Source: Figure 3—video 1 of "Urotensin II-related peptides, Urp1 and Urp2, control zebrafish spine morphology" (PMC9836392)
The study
Urp1 and Urp2 are 10-amino acid cyclic peptides made by neurons lining the central canal of the spinal cord. The authors used CRISPR/Cas9 to delete the peptide-coding sequences (alleles urp1∆P and urp2∆P) and examined body and spine shape at several ages.

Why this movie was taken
To follow the outward body shape of growing fish. It shows lateral views of wild-type and urp1∆P;urp2∆P double-mutant siblings, imaged every other day over 2.5 weeks; the related figure covers 3 to 17 days post fertilization. No fluorescent marker is described. Two panels lie side by side; from the caption order the left is probably wild type and the right the double mutant, but no label is visible in the frames seen. Whether one individual is followed throughout is not stated. No clock or scale bar is visible in those frames; many of the file's frames are repeats.

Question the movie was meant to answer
How does the body shape of double mutants compare with that of wild-type siblings during growth, and if there is any difference, when and where is it seen?

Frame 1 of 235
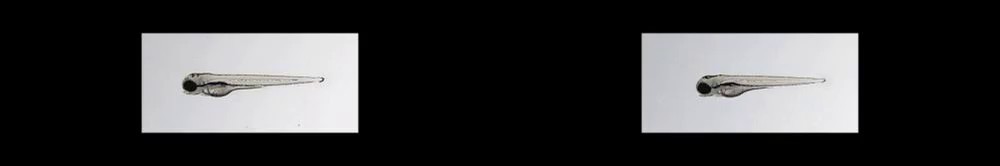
Both larvae have already built a straight body axis, with trunk and tail running nearly in line behind the head and no obvious bend in either. The pigmented eye and the bulging yolk under the anterior trunk fit a young larva near 3 days post fertilization, still provisioned by its mother. At this age the notochord, a pressurised rod of vacuolated cells in a tight sheath, is the main axial support, flanked by segmented muscle; vertebrae form around it later.

Neurons contacting the cerebrospinal fluid line the central canal and make Urp1 and Urp2. In other work, beating cilia and the Reissner fiber, a thread in that fluid, promote urp expression, and the peptides are thought to act through a urotensin receptor in dorsal muscle, altering forces along the back. Earlier knockdown and overexpression studies suggested that this pathway straightens the embryo.

The experiment removes both peptides and asks whether the axis can form straight, and then stay straight as the fish grows. If the right-hand larva is the double mutant, as the caption order suggests, its straight body argues that early straightening can proceed without them, though one animal cannot exclude a subtle or variable defect. A side view would also miss sideways bends.

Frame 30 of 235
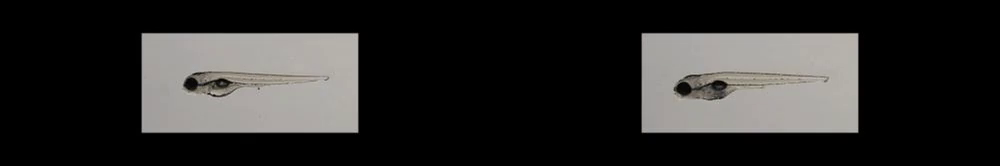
Both larvae have moved from living on yolk toward free swimming while keeping a straight axis. Early in the interval every fish still has a bulging yolk and no gas-filled bladder. Then, in one abrupt step that fits the next imaging age (probably about 5 days), a dark-rimmed oval swim bladder lies behind the head in both panels, and the yolk bulge is smaller or reshaped. In zebrafish generally, larvae first inflate this organ by swimming to the surface and gulping air, so the presumed mutant probably swims well enough to do so without Urp1 and Urp2.

Pigment pattern and body outline change between images of the same apparent age, so these are probably several siblings rather than one fish followed. That strengthens the earlier inference that early straightening can proceed without the peptides. The slight downward slope of the trunk and tail seen as the bladder first appears occurs in both panels and does not persist, so it is likely posture or individual variation.

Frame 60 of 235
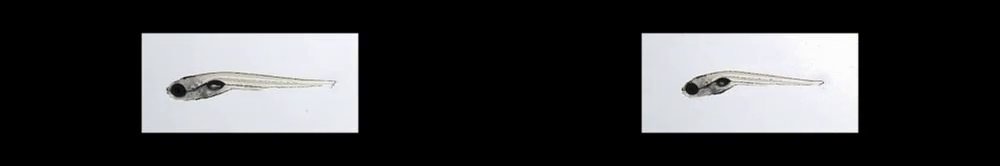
Both sets of larvae have now used up most of their yolk and probably depend on food they catch, since the rounded belly flattens beneath a still-inflated swim bladder. The change comes in one step, fitting the next imaging age, probably about 7 days. The presumed wild-type larvae are also longer than before, while the presumed mutants show no clear gain. That could reflect poorer feeding or growth without the peptides, but sibling variation is an equally good explanation with so few fish and no scale bar.

The axis still has no localised bend in either group. I earlier called the downward slope of trunk and tail non-persistent, but it recurs here, with a gentle arch of the back above the swim bladder. Because both panels show it, posture or normal larval shape explains it better than peptide loss. The notochord and trunk muscle therefore seem able to keep the body nearly straight into early free-swimming life without Urp1 and Urp2.

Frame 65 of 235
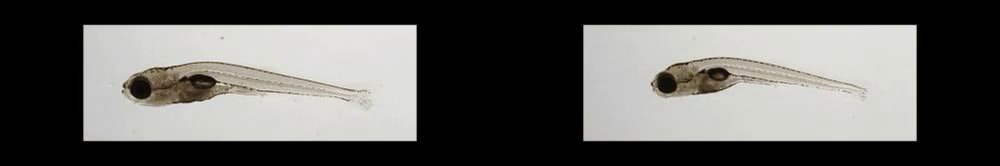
The larvae have probably reached the next imaging age, about 9 days, and the tail fin is starting to take shape. In the presumed wild type, pigment now fans out beyond and below the tip of the axis, with a smaller patch in the presumed mutant. In zebrafish generally, the first caudal fin rays form here from mesenchyme beneath the notochord tip, although rays themselves cannot be resolved. The smaller patch may mean the mutant is less advanced, since fin development tracks body size more closely than age.

Both fish look about 40 to 50% longer than at 7 days. The picture area widened at the same step, so a change of magnification cannot be ruled out from this pair alone, but the new fin patch fits real growth. The presumed mutant is still shorter, by a slightly larger proportion than before, which one pair cannot separate from sibling variation.

Both backs arch over the swim bladder and slope toward the tail, by about 11 degrees in the mutant and 9 in the wild type. This may be an early difference in axial shape, but posture or sibling variation could explain it. Neither axis has a sharp bend.

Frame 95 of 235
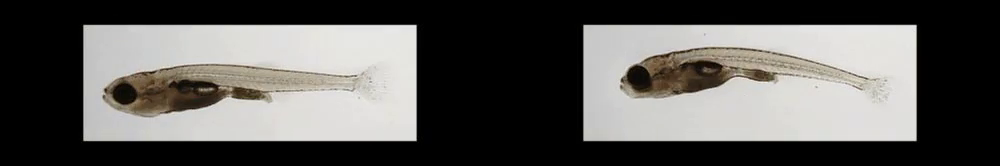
The presumed mutants are now failing to keep their backs level as the fish grow. In one step, probably to about 11 days, both groups show deeper bodies, darker and fuller guts that suggest feeding, and a broad caudal fin fan replacing the small patch beneath the tail tip. All three wild-type larvae seen since that step have nearly straight trunks, the back turning only about 5 to 6 degrees from trunk to tail, whereas all three mutants turn down by about 13 to 22 degrees. The first is the most bent, mainly through the rear half; the current one arches smoothly from behind the head to the fin. A second, rounded swim bladder lobe is appearing ahead of the first in the wild types and probably in two of the mutants, but not in the current one.

Without Urp1 and Urp2, dorsal muscle may pull too weakly to balance ventral forces as the body lengthens and swimming loads rise. That is a guess; posture could contribute, and at 9 days the gentle slopes of the two groups still overlapped.

Before the step, very small larvae appeared in both groups and mutants reached wild-type size, so the size and fin lag I suggested earlier was probably sibling variation. The small larvae were about as long as 7-day fish and lacked the fin fan. Had the display been enlarged by half, they would be shorter than hatchlings, so most of the enlargement since 7 days is probably growth.

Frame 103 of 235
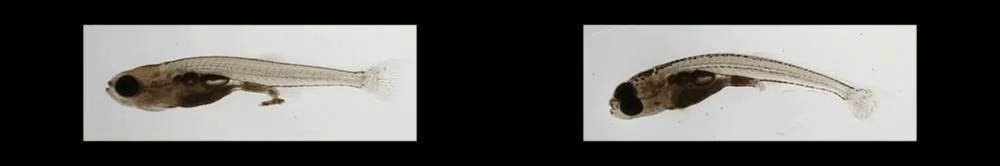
The presumed mutants are now consistently losing a level axis. Two more arch their backs and carry the tail downward, turning about 15 and 25 degrees from trunk to tail, while both new wild-type larvae keep nearly straight trunks at 5 to 8 degrees, so posture alone is a weaker explanation. The first mutant is fairly flat over the swim bladder and bends mainly behind the vent, whereas the second curves smoothly from head to tail. The second is also rolled, with both eyes showing, so its apparent curve could include some sideways bending. Without Urp1 and Urp2, the axis probably yields gradually along its length rather than failing at one point.

Other development continues in both groups. A faint fold above the mid-trunk of the wild types fits an early dorsal fin, and the rounded outline ahead of the main swim bladder chamber, probably the anterior lobe, is now clear in a strongly curved mutant too. In other work wild-type zebrafish form this lobe at about 6 mm [PMC8391828]. Guts remain dark, and material trailing from the wild-type vent suggests food is passing through. The mutant's curve therefore does not look like part of a general developmental arrest or starvation.

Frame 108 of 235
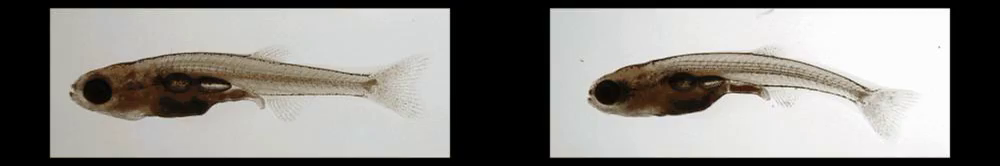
Without Urp1 and Urp2, the presumed mutant still passes the next developmental milestones but does not hold its tail level. Both siblings, probably about 13 days old, now have forked caudal fins with visible rays, and dorsal and anal fins have emerged. The pigmented line turns up at the mutant's tail base, suggesting that normal notochord flexion is under way. The rounded front chamber now clearly sits ahead of the longer one, which supports the earlier reading of an anterior swim bladder lobe.

The mutant's back stays fairly flat over the gut, then bends down through the tail behind the dorsal fin, while the wild type stays nearly straight. Only one eye shows in this mutant, so body roll is an unlikely cause of the curve.

In other zebrafish, vertebral centra mineralise around the notochord from front to back, starting at about 4 mm and finishing at about 6.7 mm total length [PMC3517302]. Fish with such well-rayed fins have probably passed that size, so the mutant's bend may already be held in a segmented spine. Vertebrae cannot be resolved here, and weak dorsal muscle tension remains a guess.

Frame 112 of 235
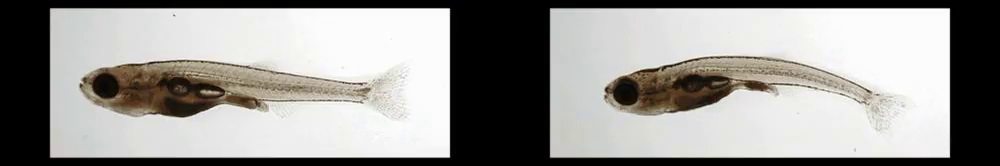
The presumed mutants again fail to hold the tail level, and the fault recurs from fish to fish. Fin size and pigment change too abruptly for growth, so these are probably two more siblings of about 13 days. The new mutant's back arches smoothly from above the swim bladder to the tail base, spreading the curve further forward than in the last one, which bent mainly behind the dorsal fin. That variation fits an axis yielding along its length rather than at one weak point.

The new wild-type fish is a useful control: its dorsal fin is smaller and fainter than its predecessor's, so it is probably less advanced, yet its trunk is nearly straight with only a slight slope. Slower development alone therefore seems unlikely to produce the mutant curve. Dark material fills the hindgut of both fish, so both have probably been feeding. Whether muscle tension, the notochord or forming vertebrae give way first cannot be seen here.

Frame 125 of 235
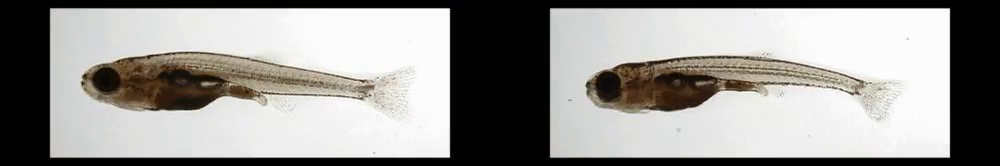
Loss of Urp1 and Urp2 seems to bend the axis in every presumed mutant, but to different degrees. Three more probable siblings of about 13 days all curve downward toward the tail, more gently than the last one. Two arch along much of the trunk and tail, while the current fish keeps a fairly flat back over the gut and bends mainly behind the dorsal fin. The larger mutants, with more visible dorsal and anal fins, are less curved than the smaller one before them, so curvature does not simply track body size or fin development.

The wild-type backs also slope toward the tail, but the axis beneath stays nearly straight; curvature is therefore a better sign of the defect than the tail level I emphasised earlier. Even a small wild-type fish is straight, and mutant heads look normally shaped. Small differences in muscle tension or axial stiffness probably set how far each mutant bends, but neither is measured here.

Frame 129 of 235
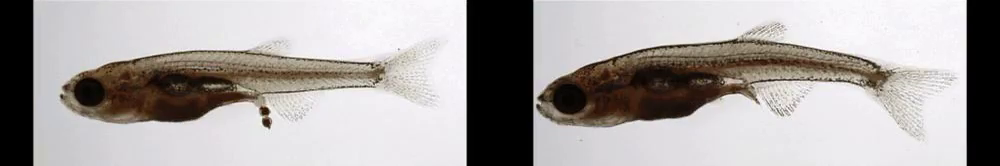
Without Urp1 and Urp2, the axis stays curved even in a presumed mutant that has grown and developed well. Both fish changed in one step, along with the framing, so these are probably siblings at the next imaging age, about 15 days. Rays now fill the dorsal, anal and forked caudal fins of both. The mutant is at least as long as the wild type and has larger fins, so delayed growth cannot explain its shape.

The mutant's back peaks near the front of the dorsal fin, and the axis then bends down to the tail base, carrying the caudal fin with it. The wild-type axis stays nearly straight to the tail. The mutant's upward slope from the head may be partly posture, but tilt alone cannot curve the axis.

The wild type is passing faeces and the mutant's gut is full, so both are probably feeding. As vertebrae ossify around the notochord at these stages in other zebrafish, the arch may be becoming skeletal, but bone is not resolved here.

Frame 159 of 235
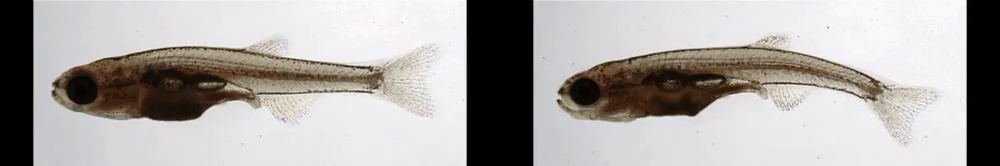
Loss of Urp1 and Urp2 leaves the axis biased toward bending the same way, tail downward, but does not fix how far it bends. Framing stays similar while size and fins jump, so these are probably several more siblings of about 15 days. All seven presumed mutants curve downward, turning from about 16 to 38 degrees between trunk and tail base, the strongest bending from the mid-trunk; the current fish is nearly flat over the gut and bends mainly behind the dorsal fin. The seven wild types turn by only about 10 to 15 degrees, much of which is the normal taper of the back, and their axes stay nearly straight. A consistent direction fits too little dorsal pull against ventral forces better than general axial weakness, though tension is not measured.

Two mutants are clearly smaller with small dorsal and anal fins, yet one is markedly arched and the other only gently bent, so curvature again does not simply track growth. Wild-type sizes are more uniform here, so slower growth in some mutants is possible again. Both swim bladder chambers are inflated in the mutants, and the small arched one trails faeces, so poor buoyancy or starvation is an unlikely cause.

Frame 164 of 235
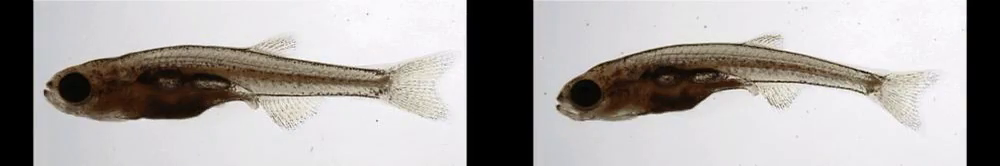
Without Urp1 and Urp2, the presumed mutant axis bends tail-downward again, here as a shallow, spread-out arch. Size, pigment and gut shape all change in one step, so these are probably two more siblings of about 15 days, although a later age cannot be excluded. The mutant's back is highest near the front of the dorsal fin, then it and the ventral edge behind the anal fin curve down together to the tail base. The wild-type back also rises over the gut, but its axis runs nearly straight behind the vent. The gentler bend than in the last mutant is therefore variation between fish, not recovery.

Oblique lines, probably the boundaries between muscle blocks, look regular in both trunks, so gross failure of muscle segmentation is an unlikely cause. Altered tension within normally patterned muscle remains possible, but these images cannot test it. This mutant is smaller than the wild type, yet its fins are well rayed and its gut is full.

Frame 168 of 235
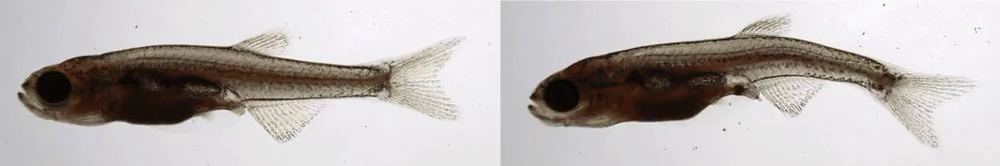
Without Urp1 and Urp2, the tail-down bend persists to what is probably the last imaging age, about 17 days, and is pronounced in a large, well-developed fish. The framing and both fish change together, which fits a new age and supports placing the last pair at 15 days. Body length to the tail base is about 13 to 15% greater than the 15-day averages in both fish; more growth is the likely reason, because sizes and developmental stages have kept step so far, although no scale is shown. The presumed mutant's back rises to the dorsal fin, then curves steeply to the tail base. Its lengthwise pigment stripes sag slightly over the hind abdomen and then follow the same arc, as does the ventral edge, so the axis itself is bent, mostly behind the abdomen, while the wild-type stripes run nearly straight.

The mutant matches its sibling in length, body depth and rayed fins, again separating the defect from growth. Perhaps the abdomen stiffens the front of the axis, leaving the muscular tail freer to bend under unbalanced dorsal and ventral tension. The steeper tail bend than in the last mutant may be worsening with age or just variation between fish.

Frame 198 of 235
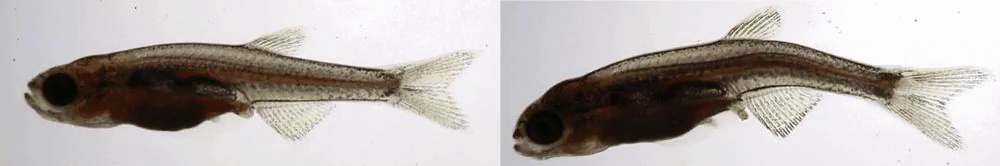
Without Urp1 and Urp2, every presumed mutant at what is probably 17 days has an abnormal axis, but not all simply bend tail-downward. Abrupt changes in shape and pigment point to seven mutant siblings since the last note. Most curve down behind the dorsal fin, by up to about 28 degrees from trunk to tail base against about 7 to 15 in the wild types. In three, however, the lengthwise stripes undulate: one humps over the abdomen and then falls past the dorsal fin, one humps over the abdomen, dips and turns sharply down at the tail base, and one sags over the hind abdomen before arching over toward the tail. Such waves partly cancel, so the end-to-end turn of two of these fish is no greater than in some wild types although the axis is clearly bent. Nothing here shows curvature worsening since 15 days. The presumed wild types differ in size, yet all keep a nearly straight axis; two of them appear to be shown twice.

In the current mutant, the back and lengthwise stripes rise to the dorsal fin, then turn down together toward the tail base. Its low head is partly posture, since the whole body is tilted. Earlier siblings, however, arch from just behind the head over the abdomen, which weakens my suggestion that the abdomen shields the front of the axis. Uneven dorsal and ventral tension along the trunk remains plausible; whether the vertebrae themselves are deformed cannot be seen.

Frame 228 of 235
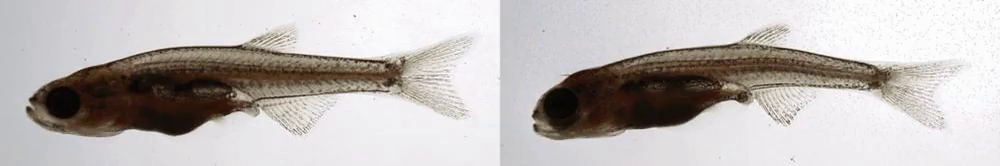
Without Urp1 and Urp2, the axis settles into more than one kind of curve by about 17 days, as seven more probable siblings show. Four presumed mutants bend strongly tail-downward behind the abdomen, by about 22 to 33 degrees. Two others join the wavy siblings seen earlier, arching over the abdomen, dipping near the dorsal fin and turning down again toward the tail; the lengthwise stripes follow this wave, so the axis itself undulates. One of them turns overall no more than a wild type, so net tail drop alone would miss it. The current, somewhat shorter mutant has only a shallow arch, which again shows how widely severity varies at one age.

The presumed wild types remain nearly straight. Mutant heads, rayed fins and full guts look broadly normal, again pointing to a defect in axial shape rather than general development. The second bend might be compensation, or uneven tension along the trunk, rather than a single tail-down pull. In adult zebrafish lacking the sensory channel of these same fluid-contacting neurons, an exaggerated trunk arch is accompanied by a compensatory tail curve without vertebral malformation [PMC10073078]. Skeletal views would be needed to show whether that applies here.

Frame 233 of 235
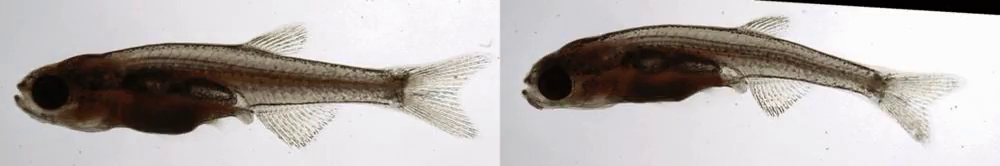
Without Urp1 and Urp2, the presumed mutant bends tail-downward once more, now in one continuous arch. Both fish change in a single step, so these are probably two more siblings of about 17 days, and the slightly stronger curve than in the last mutant is variation rather than progression. The mutant's back peaks over the abdomen, ahead of the dorsal fin, and its lengthwise stripes follow the same arc down to the tail base, without the dip of the wavy siblings. The wild-type stripes stay nearly straight. The mutant image was evidently rotated for display, so its tail level says little, but rotation cannot create curvature.

Across the movie, both groups start straight, diverge from about 11 days and stay different to the end. The typical trunk-to-tail turn is about 22 degrees in mutants at 15 days and 21 at 17, against about 11 to 12 in wild types, so the defect persists without clear worsening between these two ages, although severity and shape vary. The peptides therefore seem dispensable for first straightening but needed to keep the growing axis straight, perhaps by sustaining dorsal muscle tension. That mechanism, and the state of the vertebrae, remain untested here.

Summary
Zebrafish hold the body straight with a stiff notochord, later enclosed by vertebrae, and flanking muscle. Spinal neurons contacting cerebrospinal fluid supply Urp1 and Urp2; other work suggests these act through a receptor on slow fibres of dorsal muscle [PMC7240301]. The ages and genotypes here are inferred, and the fish are probably different siblings. At about 3 days both groups had straight axes and yolk. By about 5 days both had inflated swim bladders, and by about 7 days most yolk was gone. At about 9 days, slight arching overlapped between groups. From about 11 days, presumed mutants curved tail-downward while wild types stayed nearly straight. Mutants still grew, filled their guts, began a second swim bladder lobe at about 11 days and had rayed fins by about 13 days. Curvature persisted to about 17 days, ranging from shallow arches to strong bends, with several wavy axes and no clear worsening after 15 days. The peptides therefore seem dispensable for first straightening but needed to keep the growing axis straight, perhaps by balancing muscle tension.

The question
The movie answers partly: the difference in shape is clear, but its exact onset and cause are not. Double mutants begin as straight as wild types (frame 1) and show no convincing difference through about 9 days (frames 65 to 85, five pairs, overlapping slopes). At about 11 days (frames 86–103) every mutant back turns down more than any wild-type back, about 13–25 against 5–8 degrees. The difference recurs at about 13 (108–125), 15 (129–164) and 17 days (168–233); by then wavy mutants can have a near-normal net turn. The bend lies mainly in the trunk and tail, often behind the abdomen or dorsal fin, but sometimes begins just behind the head. Unlabelled panels, sampling every other day, apparently different individuals and two wild types apparently shown twice limit timing and progression. Side views cannot exclude sideways curvature, and vertebral shape is unresolved. The same study's scan of a 3-month double mutant shows curves in the dorsal–ventral plane, with the spine nearly straight from above and below.

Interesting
1. Severity varies among presumed mutants of similar age, from about 16 to 38 degrees at 15 days, without a firm relation to body or fin size (frames 108–164). Small differences in muscle tension or axial stiffness might be amplified during growth. Confidence is moderate that severity varies, low on cause. Follow identified fish daily, measuring curvature, length and swimming.

2. At about 17 days, at least five presumed mutants have wavy axes, most arching over the abdomen and dipping near the dorsal fin (between frames 172 and 218). This could be compensation or uneven tension; adults lacking the sensory channel of these neurons show a compensatory tail curve without vertebral malformation [PMC10073078]. Confidence is fairly high that these axes undulate, low on why. Repeated micro-CT or live bone staining would separate deformed vertebrae from normal ones aligned along a curve.

3. Divergence begins as fins and feeding advance, after swim bladder inflation. In other zebrafish the centra are mineralising over the same sizes, about 4 to 6.7 mm [PMC3517302]. Swimming loads, or the change from notochord to segmented spine, might expose a missing dorsal pull. Confidence is moderate on timing, low on mechanism. Restore peptide expression at different ages, alter swimming load, and test whether muscle relaxation under anaesthesia reduces the curve.

